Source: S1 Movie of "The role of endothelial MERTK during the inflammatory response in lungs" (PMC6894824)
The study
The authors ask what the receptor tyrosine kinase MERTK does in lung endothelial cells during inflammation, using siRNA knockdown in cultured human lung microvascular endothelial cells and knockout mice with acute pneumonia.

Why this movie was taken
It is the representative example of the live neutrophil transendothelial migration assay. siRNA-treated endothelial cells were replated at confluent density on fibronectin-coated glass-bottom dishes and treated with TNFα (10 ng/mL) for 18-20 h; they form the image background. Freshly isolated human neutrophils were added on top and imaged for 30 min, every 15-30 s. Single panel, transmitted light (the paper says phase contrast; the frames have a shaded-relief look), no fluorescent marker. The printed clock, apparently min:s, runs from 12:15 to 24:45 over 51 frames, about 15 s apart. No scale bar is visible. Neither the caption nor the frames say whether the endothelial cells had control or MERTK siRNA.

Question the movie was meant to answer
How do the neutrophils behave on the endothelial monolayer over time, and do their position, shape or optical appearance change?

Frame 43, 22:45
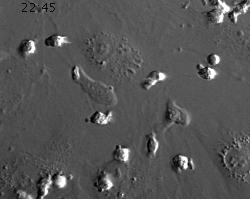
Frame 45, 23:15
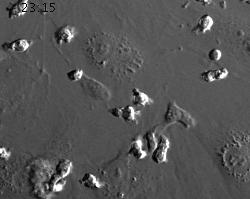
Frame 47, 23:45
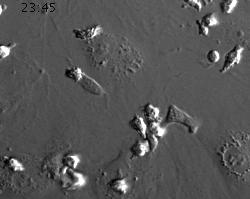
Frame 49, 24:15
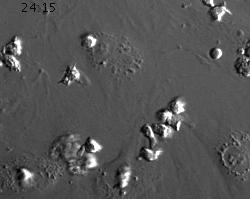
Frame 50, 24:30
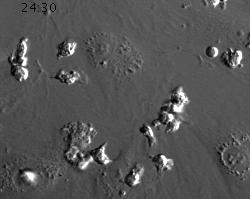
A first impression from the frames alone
A flat neutrophil drains into a raised tip that stays almost fixed, as if pulled up through an opening. Frames: the whole cell is thin at 22:30. At 22:45 one end is compact and high-relief. Over the next 90 s the tip grows into a ruffled body while the sheet narrows to a spindle and then a sliver. The tip hardly moves, although crawlers nearby cover about a body length in 30 s. Knowledge: neutrophils can pass back through endothelium (PMC4504024). Inference: a fixed, abrupt boundary between thick and thin parts suits passage through a narrow opening better than plain rounding up. The cell had been flat for about eight minutes before this. A cell spread on top, or in a gap in the monolayer, and contracting toward one firm adhesion would look similar.

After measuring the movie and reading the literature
One neutrophil seems to climb back out
In a movie meant to show white blood cells burrowing under a layer of vessel-lining cells, one flat neutrophil turned back into a thick crawler by emptying through one nearly fixed point, as if coming back out of a hole, although the movie has no depth information to prove that it had been underneath.

What cannot be known comes first: this movie has no depth information and no junction stain, so whether the flat cell lay under the endothelium, and whether there was an opening, are inferences. The claim concerns one cell in one movie.

Neutrophils leave the blood by slipping beneath the vessel lining. In this assay a thick crawler then becomes a thin grey sheet, and the source paper uses that look as its sign of a completed crossing. Here one cell runs the change backwards. It begins to flatten at about 14:30, is wholly flat from about 18:15 to 22:30, and roams some 40 px. At 22:45 one end suddenly becomes thick. Over about 105 s the thick part grows to about twice its size while the sheet shrinks. The border between them stays within 3 px while the far end of the sheet retracts 35-40 px; local drift is under 0.5 px. The observation is real, though the cell was wholly flat for about four and a half minutes, not eight.

A fixed border suits a cell drawn through a hole. The first reader named a sliding border as the refutation, and it did not slide. The same measure does register sliding: it moved about 12 px while this cell was flattening. That shows the test can fail, but also means the entry does not show the same fixed point. Entry and exit lay within half a cell diameter by eye, yet re-use of one hole is weakly supported. A faint line through the exit appears only after entry and shifts late, so it need not be a cell border. The slow tip proves little, since other cells also pause. In favour of a position underneath, a different flat cell overlaps endothelial granules without disturbing them.

Of six flat episodes counted by eye, one returns cleanly, two less cleanly, one is hidden and two leave the view still flat. The fixed border was measured only in the first.

I put reverse transendothelial migration at about 75%. A cell spread on top and contracting, or one in a gap in the monolayer, remains possible.

The passages and figures seen for this assay report no returns. But returns are well known in mouse vessels, and reportedly in cultured human cells. What remains new is a legible label-free example in this setting. TEM counts in such assays might include cells that do not stay; how often is unmeasured. The siRNA condition is unknown, so nothing follows about MERTK.

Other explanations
1. Cell spread on top, contracting toward one firm adhesion: about 13%. For: same outline in two dimensions; nothing measures depth; the boundary slid at entry. Against: the boundary is abrupt and fixed during the return; the sheet keeps low relief until gone; the paper's own criterion puts such cells below.
2. Cell in a gap in the monolayer, on bare fibronectin, climbing onto an endothelial edge: about 10%. For: monolayer continuity unproven; siRNA condition unknown, and MERTK knockdown makes layers leakier in the paper; the faint line could be a free edge. Against: no hole outline in the background median before the cell arrives; the flat cell roams some 40 px with no border met.
3. A second neutrophil arriving on top: about 2%. Against: the nearest crawler moves away by frame 43, and the tip appears on the end of the sheet.
4. Focus, drift or splice: under 1%.

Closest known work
Nearest opened: PMC6303217 (passages). Mouse cremaster: neutrophils enter a junction, withdraw and crawl on the luminal side ('aborted' TEM, ~2% of crawlers in TNF control-antibody tissue, ~15% with CXCL2 blocked); others return from the sub-endothelial space (>25% with CXCL1 blocked). Same: return through the endothelium within minutes to an hour. Differs: in vivo, mouse, flow, labelled junctions.
- PMC3634075 (passages): near-identical assay (human neutrophils, TNF-activated HUVEC, phase contrast, 30 min); same optical reading; gaps close within minutes; repeated attempts noted; no return after full crossing in passages read.
- PMC7190919 (passages): says reverse TEM was first described in vitro for human neutrophils; that primary paper (I take it as Buckley 2006) was not opened.
- PMC4504024 (passages): reverse TEM in mouse, LTB4-elastase-JAM-C.
- PMC12091226 (passages): static HUVEC; monocytes showed no reverse transition.
- PMC8437435, PMC10407253 (passages): exit hotspots, no reverse use found.
Left as new: only a label-free example of one human neutrophil in a lung microvascular, no-flow assay, with boundary and timing measured.

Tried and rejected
- Same-pore claim as a main finding: dropped, because the boundary slid from 6.5 to 18.5 px during entry.
- Faint line as a cell border: weakened, since it is absent before entry and shifts late.
- First boundary metric (SD <12): jumped to the bright rim at frames 47-48; thresholds 20/25/30 agree within about 2.5 px.
- Slow tip as evidence: rejected; pauses are common.
- Other reversals: left cell relief falls 49.5 to 22.7 and returns to 55.4; right cell falls 57.7 to 37.6 and returns to 65.2. Boxes contain neighbours; the right cell may never have crossed; the left cell's raised centroid wanders about 10 px and shows no fixed point. Lower-right cell not counted, hidden by a cluster.
- Lower-right drift patch: several px, with failed registrations; taken as endothelial movement.

